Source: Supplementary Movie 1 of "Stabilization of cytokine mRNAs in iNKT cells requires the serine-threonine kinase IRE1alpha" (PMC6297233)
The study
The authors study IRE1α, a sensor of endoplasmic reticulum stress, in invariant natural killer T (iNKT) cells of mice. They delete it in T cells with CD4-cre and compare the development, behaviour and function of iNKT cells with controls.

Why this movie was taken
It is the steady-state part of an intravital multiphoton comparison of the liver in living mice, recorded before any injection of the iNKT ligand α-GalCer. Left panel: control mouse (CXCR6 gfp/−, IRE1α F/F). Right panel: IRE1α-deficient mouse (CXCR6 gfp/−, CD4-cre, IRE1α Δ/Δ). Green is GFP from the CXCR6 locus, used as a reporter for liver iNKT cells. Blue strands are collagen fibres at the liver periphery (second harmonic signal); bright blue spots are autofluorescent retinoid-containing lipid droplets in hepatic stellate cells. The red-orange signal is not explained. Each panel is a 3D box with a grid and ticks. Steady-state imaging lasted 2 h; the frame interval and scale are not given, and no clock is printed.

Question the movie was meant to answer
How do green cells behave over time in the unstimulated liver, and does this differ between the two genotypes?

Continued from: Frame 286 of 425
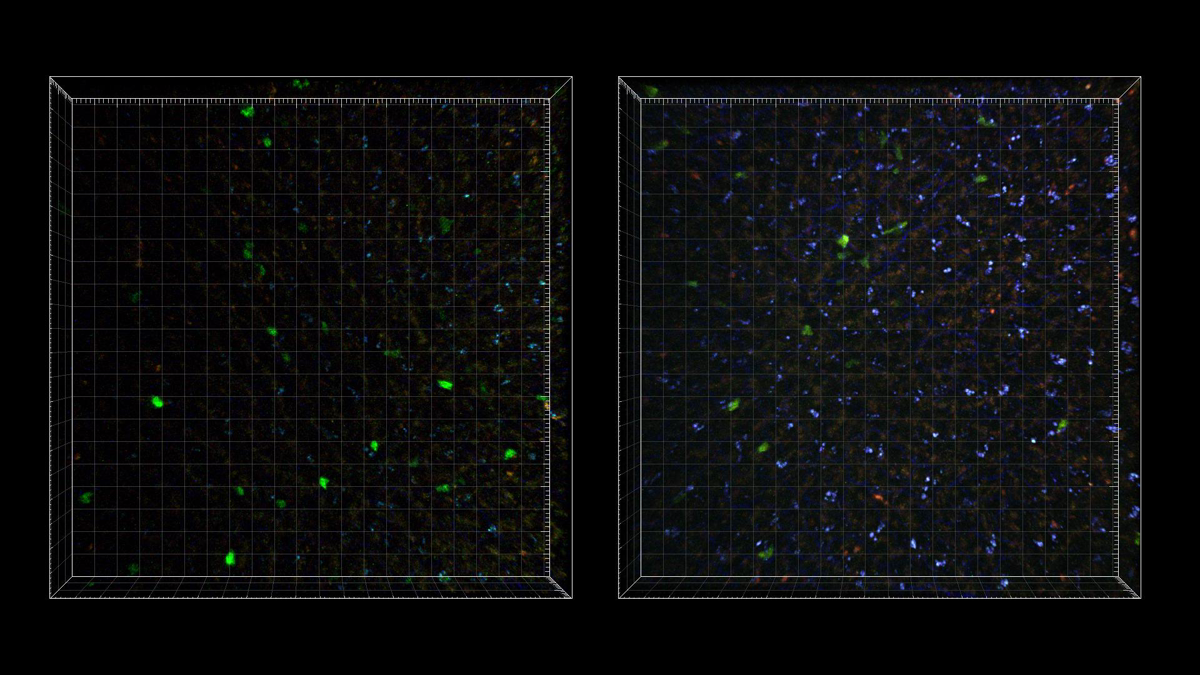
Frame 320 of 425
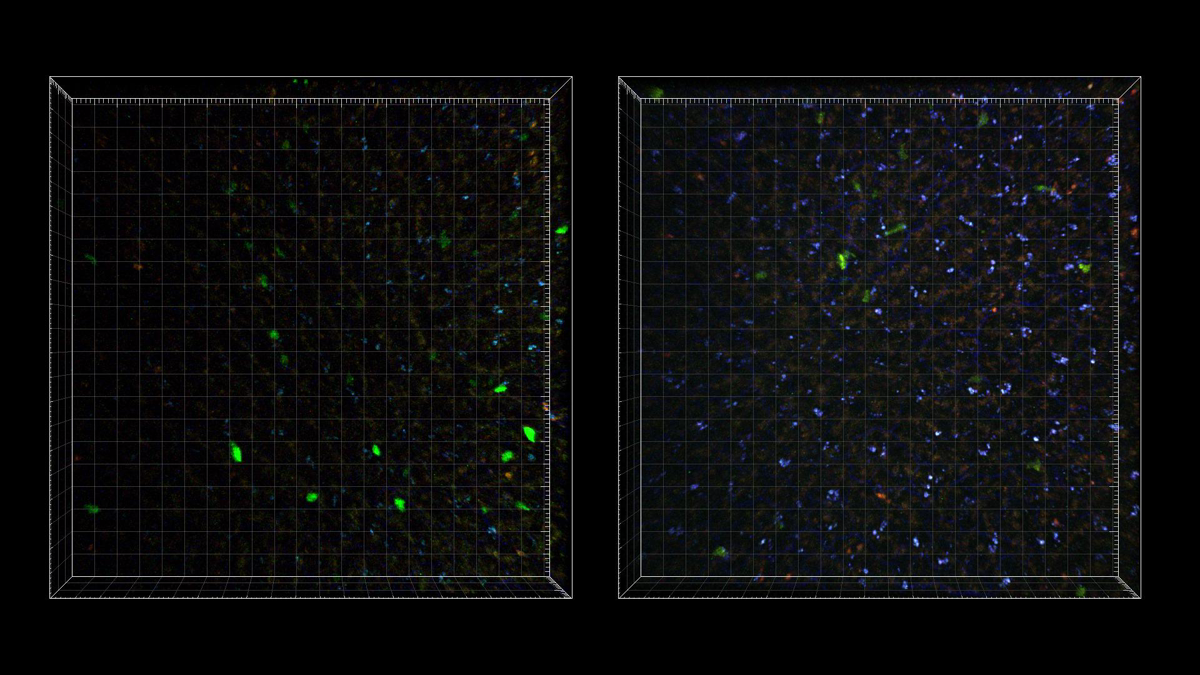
The iNKT cells keep patrolling, and now meet and pass without stopping. Near the control's right edge, a bright cell on a sustained run meets another crawling in from the edge; they pass about a cell length apart and continue in opposite directions, so mere proximity does not trigger arrest. Perhaps they use neighbouring sinusoids or different depths. Two other control cells make long, fairly straight runs, while the bent cell and the central pair stay arrested.

In the IRE1α-deficient liver, one cell crawls in from the right edge and an upper cell runs outward, stretching midway. The loose upper group is still slow: the bright cell creeps and lengthens, a neighbour arcs away, and the thin cell stays where it has been all along. A long shape therefore need not mean fast crawling. Several left-hand mutant cells fade, leaving that side sparse; the stellate droplets beside them stay as bright as before, so the cells have probably moved deeper, though death or departure cannot be excluded. Directed runs and long arrests still occur in both genotypes.

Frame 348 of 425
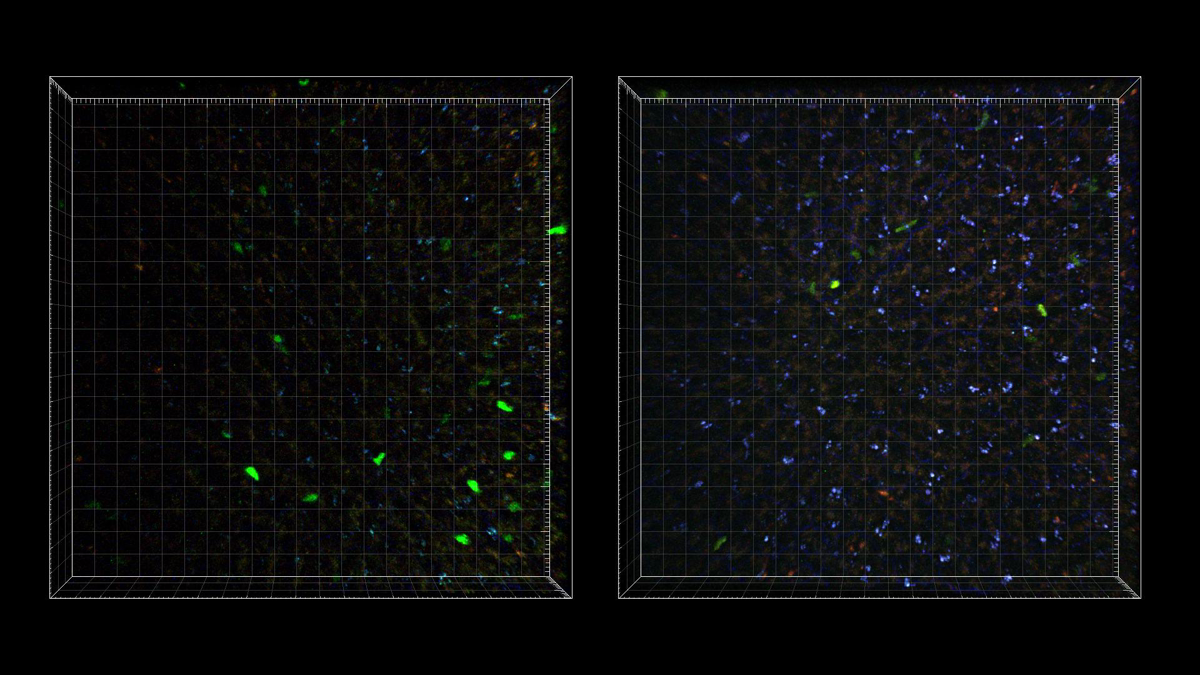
The iNKT cells keep patrolling in both livers, and reversals and near-contacts dominate this interval. In the control, the bright left-hand cell crawls forward, becomes compact, then backs along its path. The upper of the bright cells near the right edge also doubles back, stretching as it sets out on its new heading. Probably the leading actin front collapses and a new one forms at another pole. The lower cell hooks at its turn, then runs on. Another slides past the arrested bent cell, almost touching it, without stopping; this strengthens the view that proximity alone does not arrest patrol. The branched central cell stays put while remodelling its arms.

In the IRE1α-deficient liver, a right-hand cell crawls steadily inward, then turns. The thin cell shortens and lengthens again with little net travel, so its long shape is not simply imposed by a channel; it also contracts actively. The bright upper cell creeps while a dim one crawls in from the left and comes up beside it, so a loose association persists. Basal patrolling still looks alike.

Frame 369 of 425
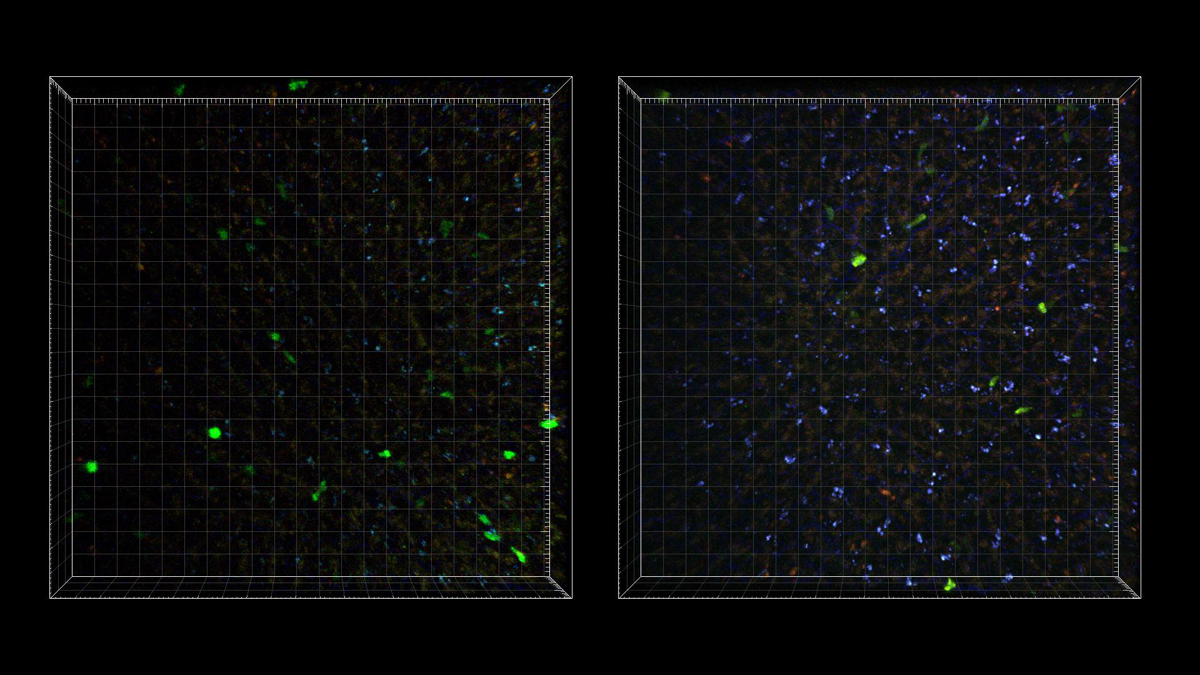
The iNKT cells keep exploring in both livers, and one control encounter shows how little passing alone disturbs a run. The bright left-hand cell continues outward as a dim cell approaches on an opposing path. Their outlines merge, then the dim cell emerges behind it and both carry on, so overlap in depth, or squeezing past in a shared channel, is likelier than division. Another control cell crawls in from the left edge. At lower right, two bright cells head toward the corner one behind the other; the rear one dims and ends as two bodies, perhaps two cells. The branched cell keeps remodelling its arms in place and then becomes compact, while the bent cell stays arrested.

In the IRE1α-deficient liver, the loose upper association breaks: the dim cell that had come alongside crawls off by about five cell lengths, while the bright cell turns, advances toward the stationary thin cell and ends over a dim neighbour that had stayed in its way. A lower-left cell crawls inward and fades, probably into depth, as two cells brighten at right. Basal crawling therefore persists without IRE1α.

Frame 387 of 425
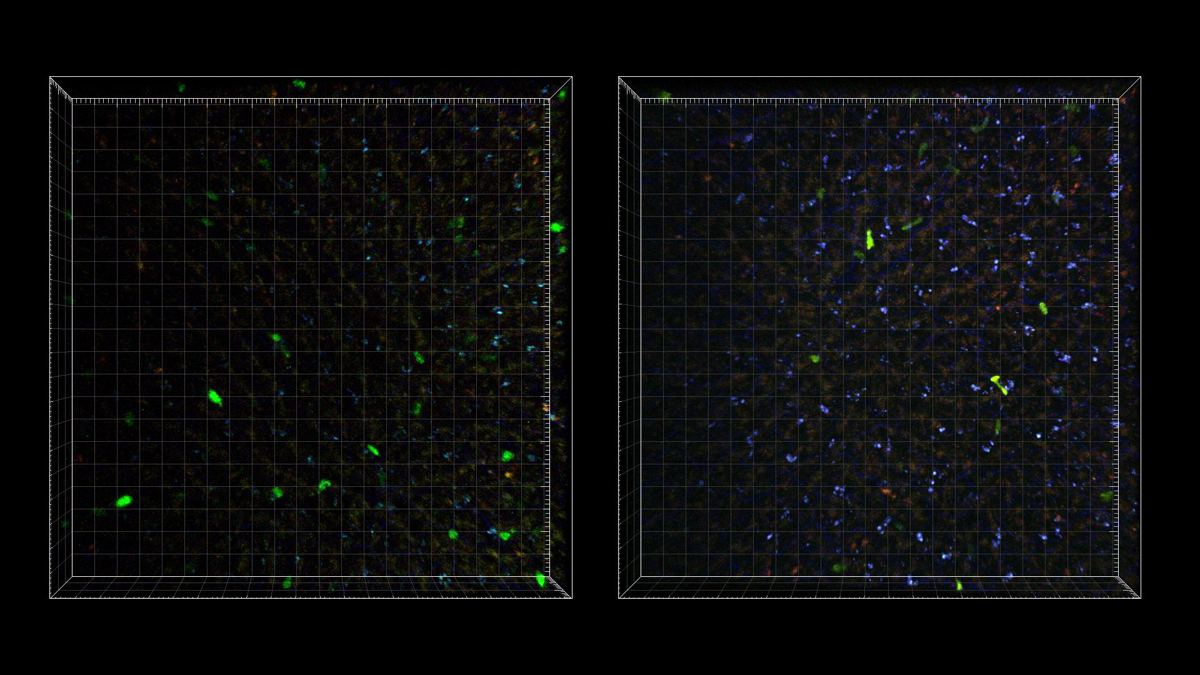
The iNKT cells keep patrolling in both livers, and a control cell shows the sequence of repolarisation. The bright left-central cell starts round, extends one way and stretches, then becomes two-lobed and ends elongated on a new heading, a couple of cell lengths from its start. Probably one actin front wins, then yields to another as the rear detaches. The bright cell near the left edge instead crawls steadily inward, so direction is again set cell by cell. At lower right, the two bodies behind the leading cell move apart, confirming separate cells, while the leader reaches the corner. The bent cell remains arrested.

In the IRE1α-deficient liver, a right-hand cell brightens, forks and ends dumbbell-shaped with little net travel, as if probing from one adhesion site, though a second overlapping cell could add to its outline. Its dimmer neighbour moves past and stretches. The bright upper cell creeps past the dim cell it had overlapped, leaving it behind, and elongates, while the thin one shortens and lengthens again. Protrusion and shape change persist without IRE1α.

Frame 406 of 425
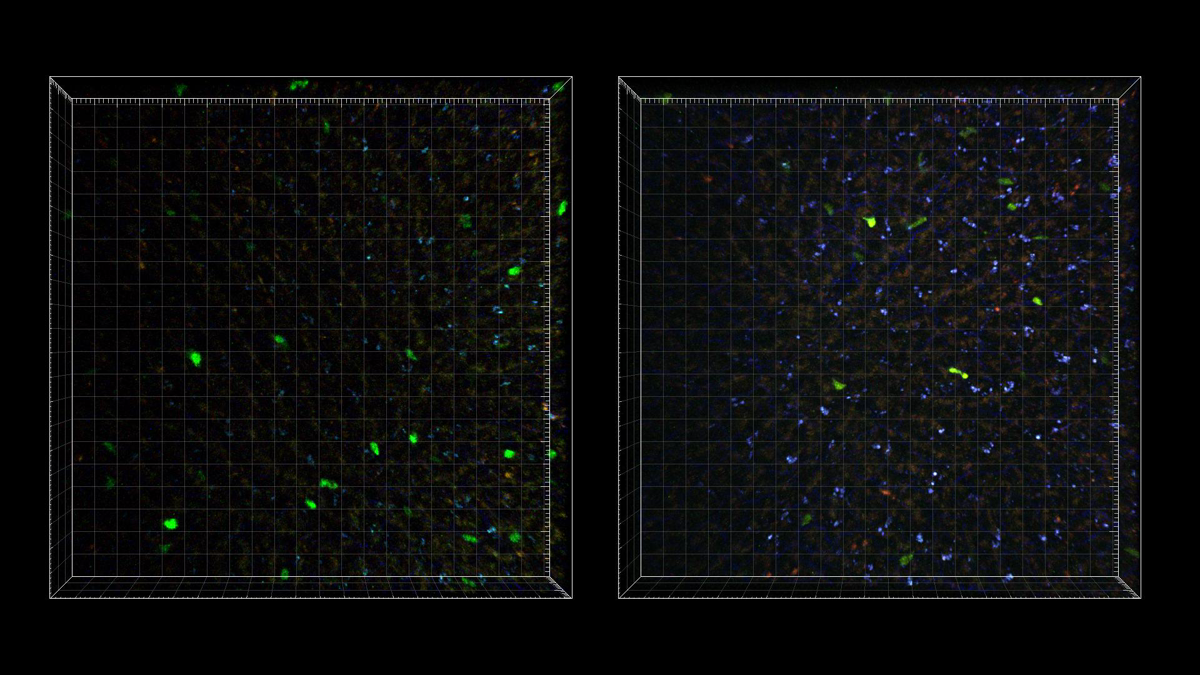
The iNKT cells keep patrolling in both livers, and a mutant cell now turns probing into travel. The dumbbell-shaped right-hand cell pulls in to a single compact body, crawls inward about three cell lengths, pauses, then stretches into two lobes again at its new site. This favours one cell over two overlapping ones, though overlap is not excluded. Probably a forward lobe adheres and myosin-driven contraction draws in the rear, a cycle that runs without IRE1α. Another mutant cell, near the lower edge, makes the longest run, four to five cell lengths, and a dim left-central one also crawls inward, whereas the bright upper cell advances briefly and rounds up, and the thin stretched one barely moves.

In the control, both bright left-hand cells continue sustained runs on separate headings. A cell at the right edge brightens and crawls several cell lengths inward while its neighbour stays near the edge. Another nears the branched cell, which has re-extended, but they end apart. The corner leader disappears, probably leaving the volume, and the bent cell stays arrested.

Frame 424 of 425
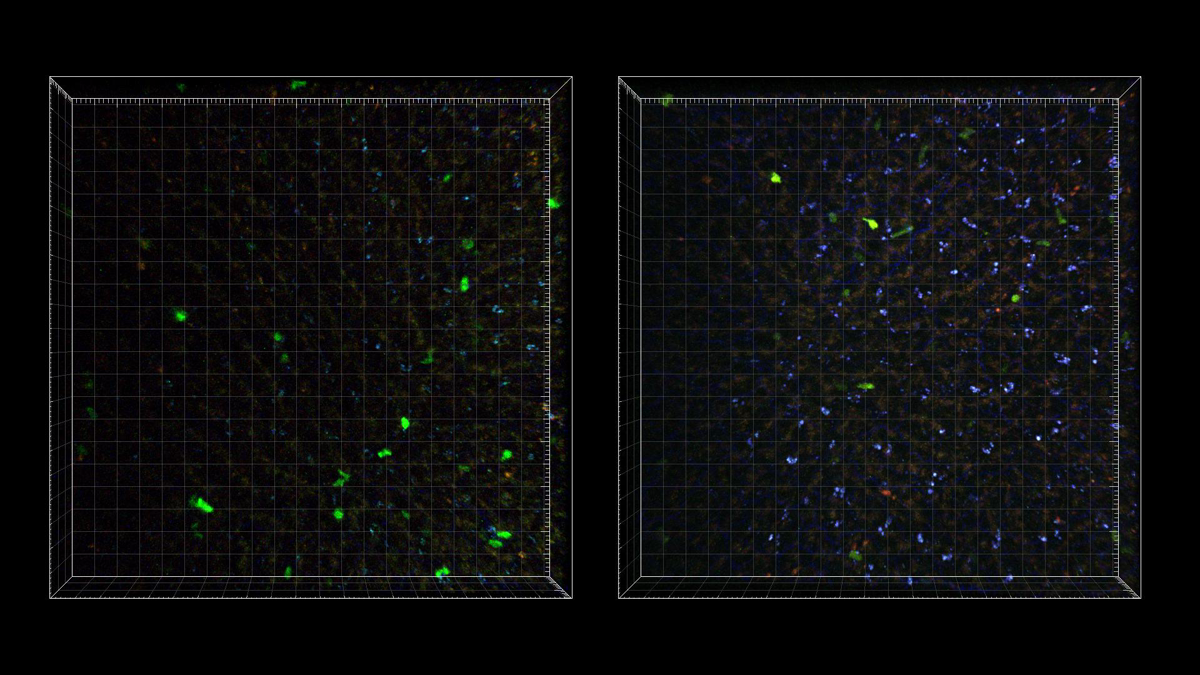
The iNKT cells are still patrolling singly as the steady-state recording ends, and a control cell completes a clear crawling cycle. The bright lower-left cell extends a lobe, stretches into a dumbbell, pulls up its rear, then elongates on a new heading. The mutant right-hand cell did much the same earlier, so this cycle, probably actin protrusion followed by myosin contraction, does not require IRE1α. Another control cell crawls inward from the right, and one passes beneath the branched cell, which only remodels its arms. The bent cell remains arrested.

In the IRE1α-deficient liver, the former dumbbell cell crawls inward, shrinks, dims and vanishes, while a compact cell appears at upper left, both probably changing depth. A left-central cell and one near the lower edge crawl on steadily, by some three and four cell lengths; the bright upper cell stays put as its thin neighbour shifts slightly toward it.

Across the movie, both genotypes run, pause, turn and meet without lasting large clusters. Tracked cells move at the same median pace in both, about a fifth of a cell length per time point, so basal patrolling looks largely IRE1α-independent, though one field per genotype cannot exclude a small difference and responses to α-GalCer remain untested here.

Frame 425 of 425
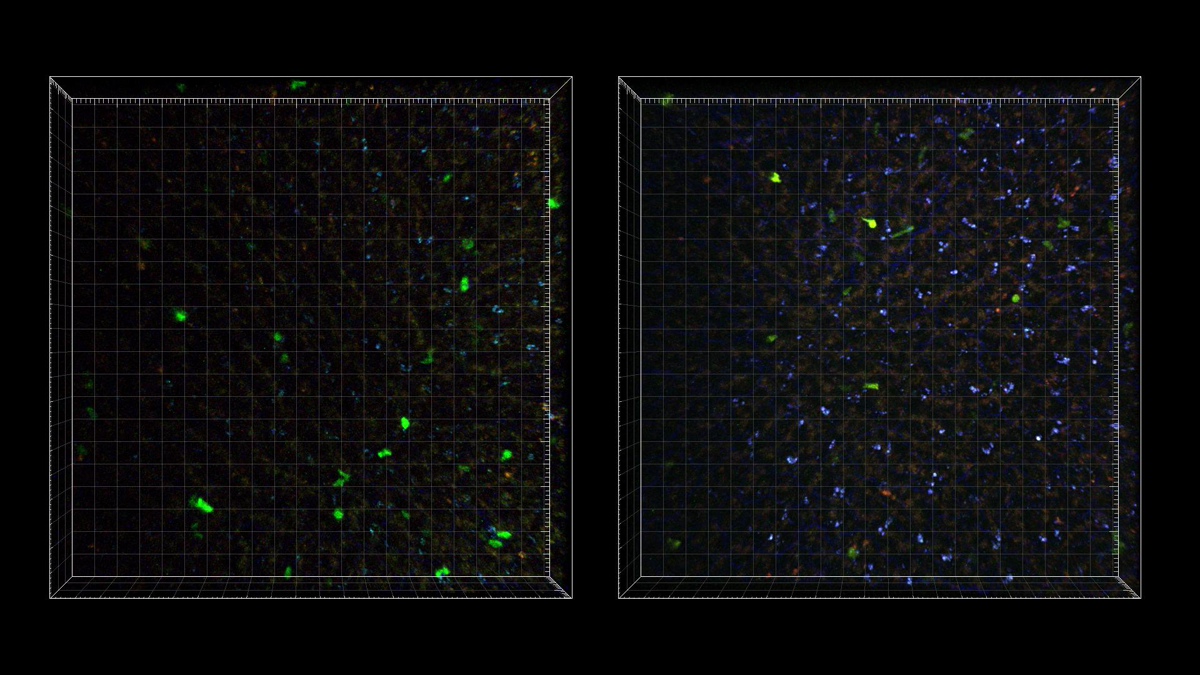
Over this single step no iNKT cell completes a run, but IRE1α-deficient cells are still reshaping, so patrolling has not stopped as the recording ends. The bright upper mutant cell keeps its place while its body rounds and its trailing process narrows, probably a uropod-like tail still held by adhesion. Two dimmer right-hand cells change outline, one becoming more compact, and a lower cell shifts by a fraction of its length. The thin cell and the round right-hand cell hold still. Faint cells that appear at left probably rose from depth.

In the control, no cell changes even in outline; simultaneous arrest is unlikely, so its last image is probably repeated, and this step cannot compare the genotypes. The overall reading stands: basal patrolling shows no obvious need for IRE1α.

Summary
Liver iNKT cells are known to patrol sinusoids, crawling along endothelium without directional bias; CXCR6 supports their survival, not the crawling [PMC7527534]. GFP from the CXCR6 locus marks them here, though not exclusively.

Recording lasted 2 h; without a clock, I date events by frame. Each image is held for two or three frames, giving 184 time points. Scattered single cells, about twenty per field (frame 1), proved migratory by frame 37, moving past nearly stationary stellate droplets. They turned and restarted (frames 61-121), visited arrested cells and left again (91-160), backtracked and shared paths (121-200). A loose mutant group formed around frames 237-258 and loosened by 286. Later cells passed without stopping (320-369), while single cells reached forward and pulled up their rears (387-424). Actin protrusion and myosin contraction probably drive this.

Mutant cells on the left dwindled from about five to one or two after frame 300. The droplets there also dimmed, by about a quarter, but mainly after frame 330, so movement into depth or departure probably came first and signal loss added to it.

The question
In unstimulated liver, GFP-positive cells mostly patrol singly, mixing runs, pauses, reversals, shape changes and long arrests, without lasting large clusters. Both genotypes do this, and at the same median pace: about 0.2 cell length per time point in control and mutant, with 24% and 28% of steps nearly still. The same measurement in the paper's recording after α-GalCer gives about a sixth of that pace in both livers, so it would have detected arrest. IRE1α is thus not visibly required for basal crawling.

The movie answers the behavioural question clearly but the comparison only partly. It shows one field per genotype, uncalibrated, projected from depth, with different display and fewer visible mutant cells late on. In the last two thirds near-still steps were commoner in the mutant (about 35% against 22-26%), but a few long-arrested cells weigh heavily there. The final step, with the control image repeated, cannot compare them.

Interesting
First, both livers hold cells that stay put for the whole recording (frames 1-425) while neighbours crawl: the bent control cell, the brighter member of the control central pair, and the thin mutant cell, which repeatedly extends and contracts from a fixed end. They may be adhesion-held, antigen-engaged or another CXCR6-expressing cell type. I am confident of the arrest, not its cause. CD1d-tetramer staining, calcium imaging and CD1d or integrin blockade could separate these.

Second, proximity has different outcomes: control cells visit an arrested cell and leave (91-160) or pass without stopping (320-369), whereas mutant cells linger together (237-258) before loosening. Local chemokine, adhesion or chance could explain this. Confidence is moderate for the encounters, low for signalling or a genotype effect. Three-dimensional tracking against randomised paths, with endothelial and Kupffer-cell labels, would test it.

Third, cells follow common tracks yet reverse and travel oppositely (121-200), suggesting that vessels set the paths while each cell chooses its direction. I am confident of the reversals, less so of confinement. Labelling sinusoids and measuring flow alongside tracks would test it.

